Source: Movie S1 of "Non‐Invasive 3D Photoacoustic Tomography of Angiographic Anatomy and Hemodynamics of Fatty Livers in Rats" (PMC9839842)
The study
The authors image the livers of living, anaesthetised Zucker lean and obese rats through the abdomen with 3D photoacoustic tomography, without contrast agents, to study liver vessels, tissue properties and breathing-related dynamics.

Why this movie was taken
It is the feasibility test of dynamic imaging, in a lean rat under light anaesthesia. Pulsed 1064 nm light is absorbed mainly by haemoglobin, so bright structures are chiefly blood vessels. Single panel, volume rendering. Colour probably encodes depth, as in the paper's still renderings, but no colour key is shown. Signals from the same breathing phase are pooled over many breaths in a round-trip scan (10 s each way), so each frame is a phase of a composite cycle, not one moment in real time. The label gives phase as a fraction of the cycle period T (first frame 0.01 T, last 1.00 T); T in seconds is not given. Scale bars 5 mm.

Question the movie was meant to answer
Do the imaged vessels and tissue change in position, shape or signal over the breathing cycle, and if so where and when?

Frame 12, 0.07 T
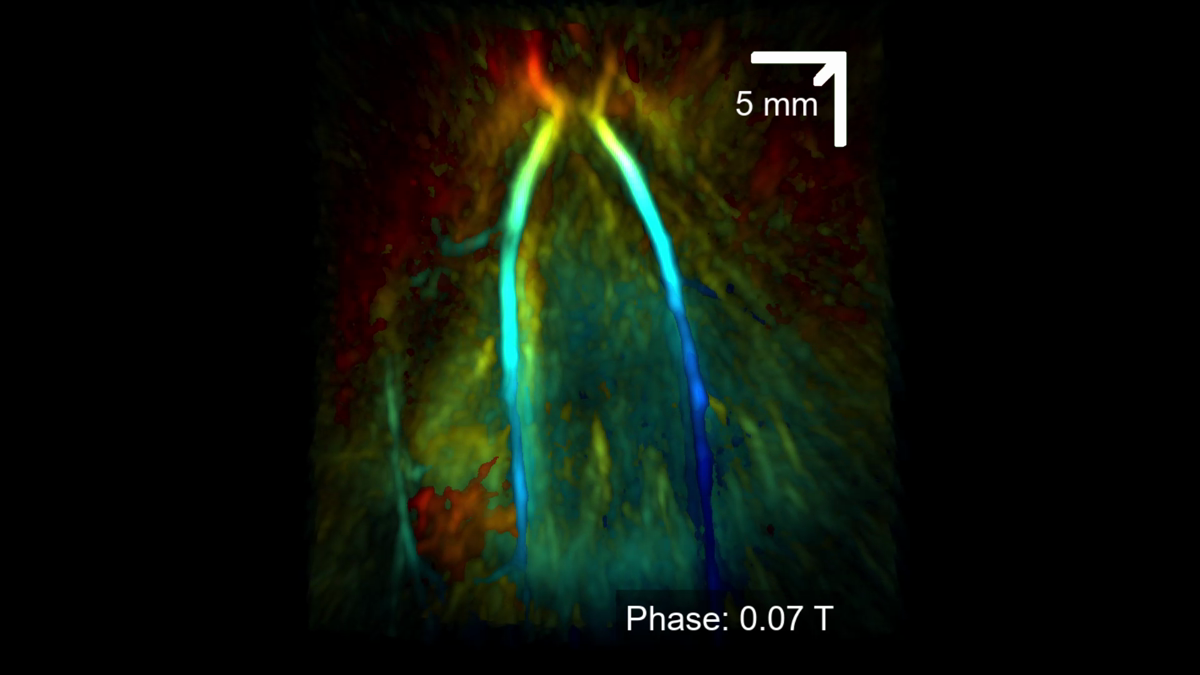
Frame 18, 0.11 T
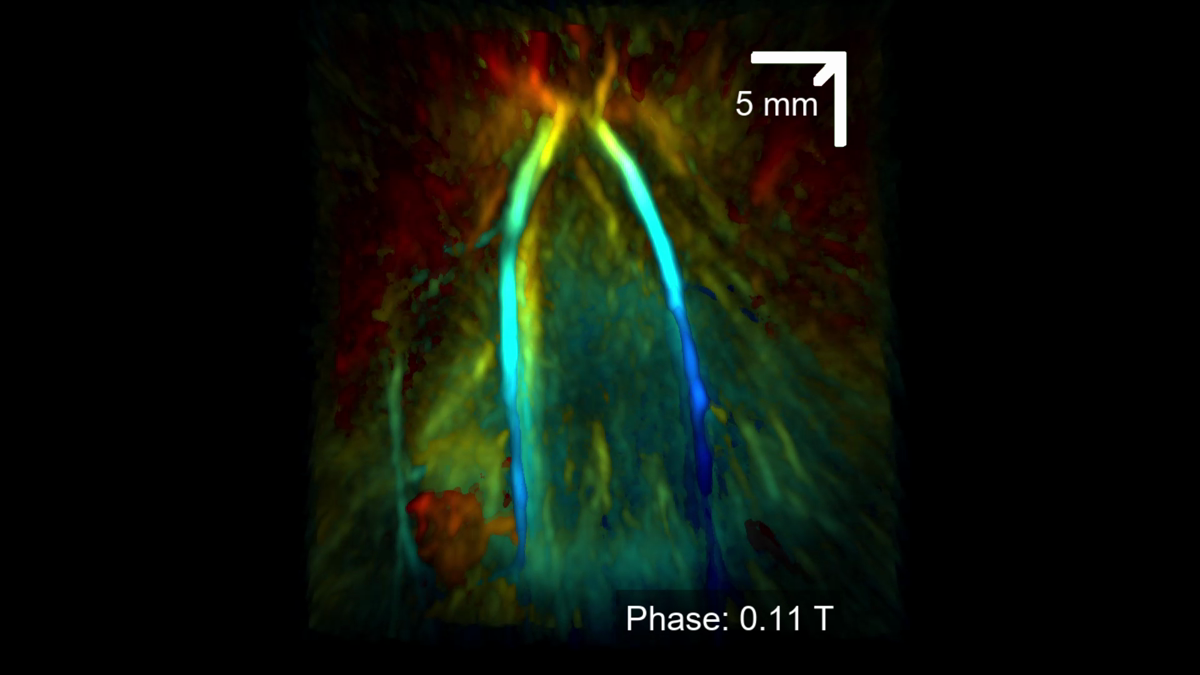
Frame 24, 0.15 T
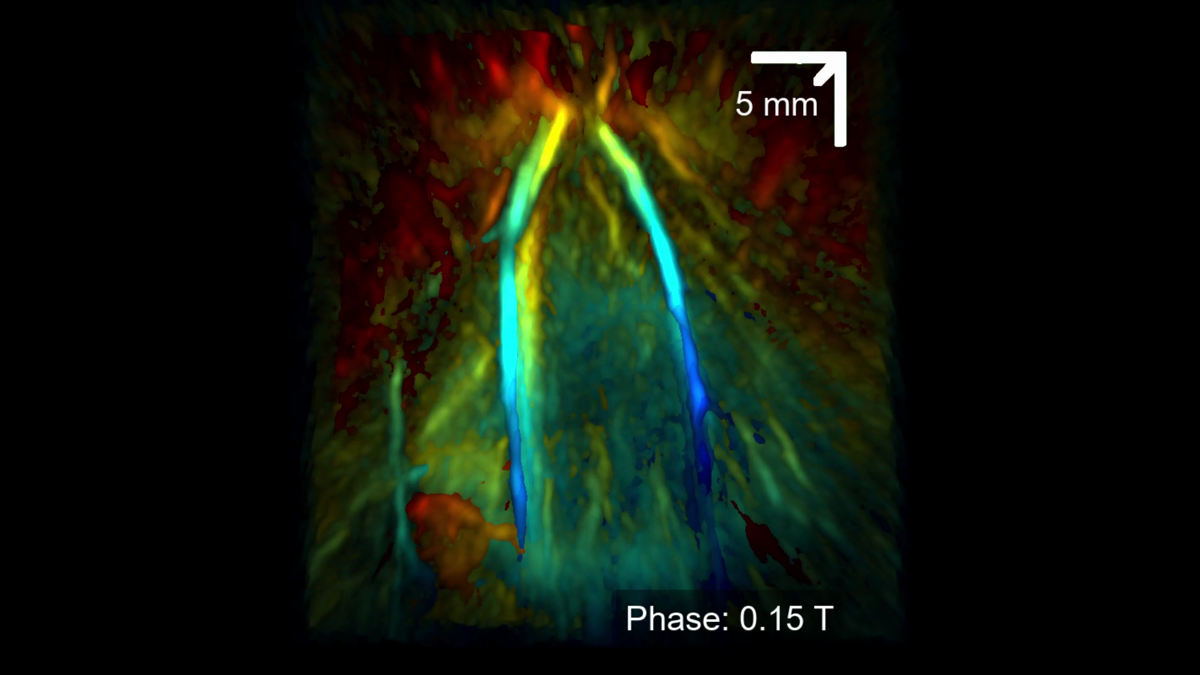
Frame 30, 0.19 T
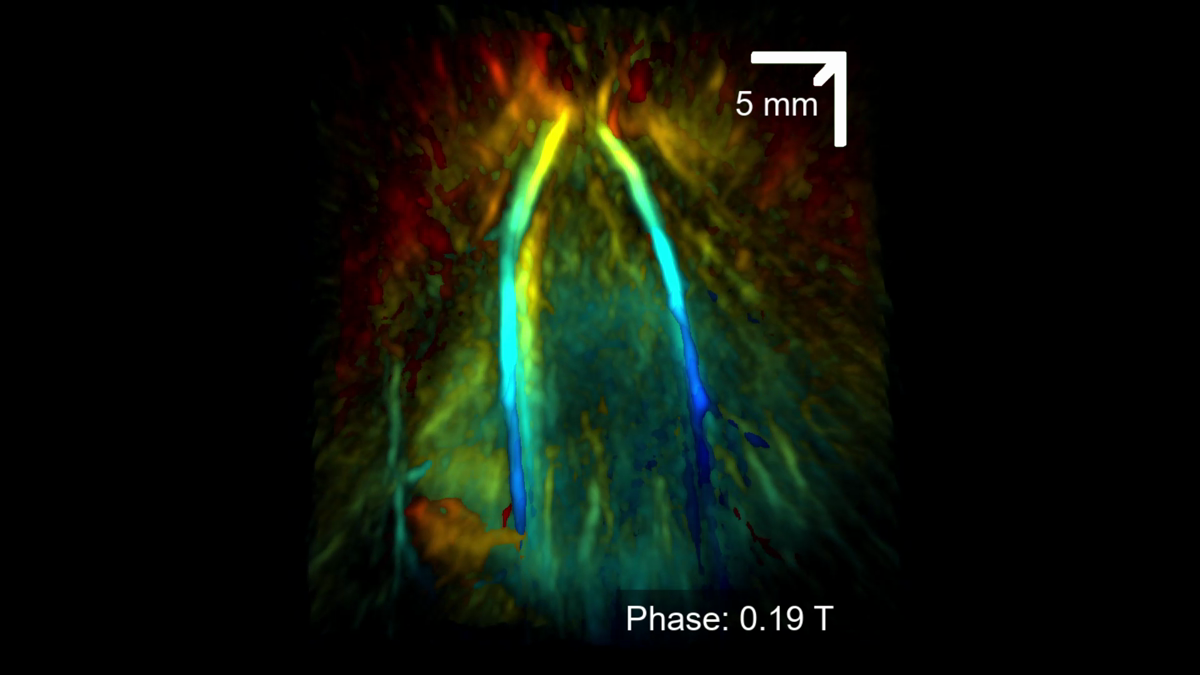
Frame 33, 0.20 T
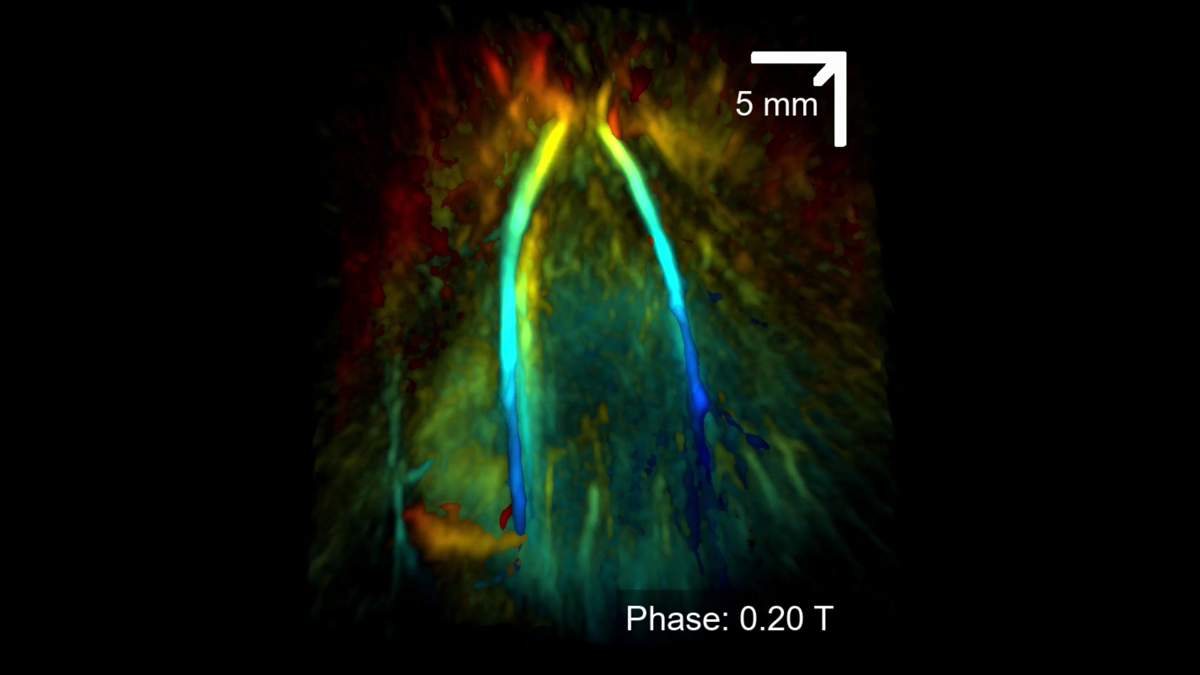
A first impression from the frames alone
The upper abdominal wall may seesaw: it seems to sink near the ribs while it rises tailward during the presumed inspiration. Seen: during the tailward excursion the headward trunks shift toward the depth code of their own roots. The tailward part of the branched trunk shifts the other way, toward the code of the trunks' tail ends. Both changes reverse on the return. The code slides by 1-2 mm, more than the trunk heads' 0.6-0.8 mm displacement, so simple carriage of a sloped vessel does not explain it. Established: the diaphragm pushes the belly outward, and in anaesthetised or very compliant chests the lower ribs can be drawn inward. Inference: if the roots' code means deep, the wall by the ribs moves inward while the belly moves outward, a small paradoxical or lever-like motion. Simple pivoting against the support or membrane would look similar. The colour key is missing, so the sign of the motion is unknown.

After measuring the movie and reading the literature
Rat belly-wall vessels seesaw with each breath
In one rat's averaged breath, the two long vessels of the belly wall appear to tip, the end near the ribs moving deeper while the tail end moves nearer the surface, a pivoting motion the authors had already described.

The cause cannot be tested here: no depth traces, rib or support motion, airflow or second animal are available. What can be tested is the colour change, and it is present in 2 of 2 trunks of one rat in one averaged breath.

The trunks are the superior epigastric vessels, which run from under the ribs into the ventral belly wall. During the excursion their headward stretches turn from cyan to the yellow of their roots, by about 110 degrees of hue, and their tailward stretches turn bluer, by 26 degrees on the branched trunk and 11 on the other. With jumping rows removed, 38 of 60 head rows go deeper and none shallower; 53 of 74 tail rows go shallower and one deeper. The tail effect is on both trunks, not only the branched one.

Some measurements cut against a tidy seesaw. About half of the right-tail rows jump to other structures, and twenty of them read deeper. Tails begin earlier and return later than heads, so a rigid lever is not shown, although clipped colour can delay the head reading. The left head contour briefly moves the other way at start and end.

Of the proposed refutations, carriage of a sloped vessel fails on the right trunk, where head and tail need opposite slides. On the left a 42-58 pixel slide fits part of the tail, but it far exceeds the 13-14 pixel apex motion and does not supply the blue reached. Colour rescaling fails because two yellow structures move to opposite codes in the same frames.

The sign is inferred. Fig. 2's key puts blue on the near side, and Fig. 5b shows earliest arrival at end-inspiration. So the belly probably moves outward while the wall near the ribs goes deeper.

The finding is the authors' own. Section 2.3 says upper and lower parts of these vessels vary oppositely, most likely because the diaphragm "serves as a pivot for motion along the z-axis". Fig. 5c and the graphical abstract map it, and Suppl. Fig. 4 plots it. The movie adds only the probable direction and the unequal timing.

Paradoxical chest-wall motion is not shown. The rat lay prone over a coupling cup with taped limbs, so rocking on the support would look the same. In isoflurane-anaesthetised rats, inductance bands found rib cage and abdomen in synchrony (PMC7691344), though that method does not resolve the costal margin. I judge the opposite-sign motion real (0.85), already published, and its paradoxical reading unlikely and untested (0.08).

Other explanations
1. Tailward carriage of a rigid sloped vessel. RIGHT trunk: against; the best slide is +20 to +32 px for the head but -40 to -60 px for the tail (-60 is the search limit). LEFT trunk: partly for; one tailward slide of 42-58 px lowers the tail residual (for example 10.8 to 4.1 deg at frame 51), because its resting hue is not monotonic. But the apex moves only 13-14 px, and the left tail's 215 deg is bluer than its resting profile, about 188-190, supplies. Contributes to the heads; as sole cause 0.04.
2. Per-phase rescaling of colour. Against: in the same frames a yellow side branch goes 74 to about 51 deg (deeper) while the yellow left liver field goes 75-79 to 97 (shallower), and the teal liver stays near 149-155. 0.02.
3. Another vessel or brightness taking over. For: it happens in 27 of 55 right-tail rows, 9 of 55 left-tail and 10 of 20 left-mid rows. Against: the signs survive when those rows are removed. As main cause 0.08.
4. Reconstruction error from the fixed tissue/D2O boundary: about 0.1 mm by estimate; minor. Sparse sampling per phase could distort individual frames.
5. Rocking on the cup rim or plastic wrap. Not excluded; about 0.35.
6. True paradoxical inward motion of the costal margin. Not excluded, nothing measured for it; about 0.1.

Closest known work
PMC9839842 (opened; source): same vessels, same opposite variation, same pivot along z. It argues from amplitude at fixed voxels. Left as new: only the probable direction, rib end deeper and tail end shallower, and the unequal timing.
PMC7691344 (passages opened): inductance bands on five isoflurane-anaesthetised rats; rib cage and abdomen synchronous (mean phase angle 8.9 deg). It differs in measuring circumference of the upper rib cage and abdomen, not local depth at the costal margin. It weighs against whole-rib-cage paradox being usual.
PMC7873071, PMC9807634 (listing only, a check, not opened): same platform, other uses.

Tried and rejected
Pure carriage (rejected by sign on the right; on the left only by size and by the bluer hue). Per-phase rescaling. Head hue to millimetres (abandoned, clipped). Branch-point templates (Lbranch and Lhead jump). Right tail below about y 430 dropped for takeover. Searches for paradoxical rib motion in anaesthetised rodents gave no direct match.

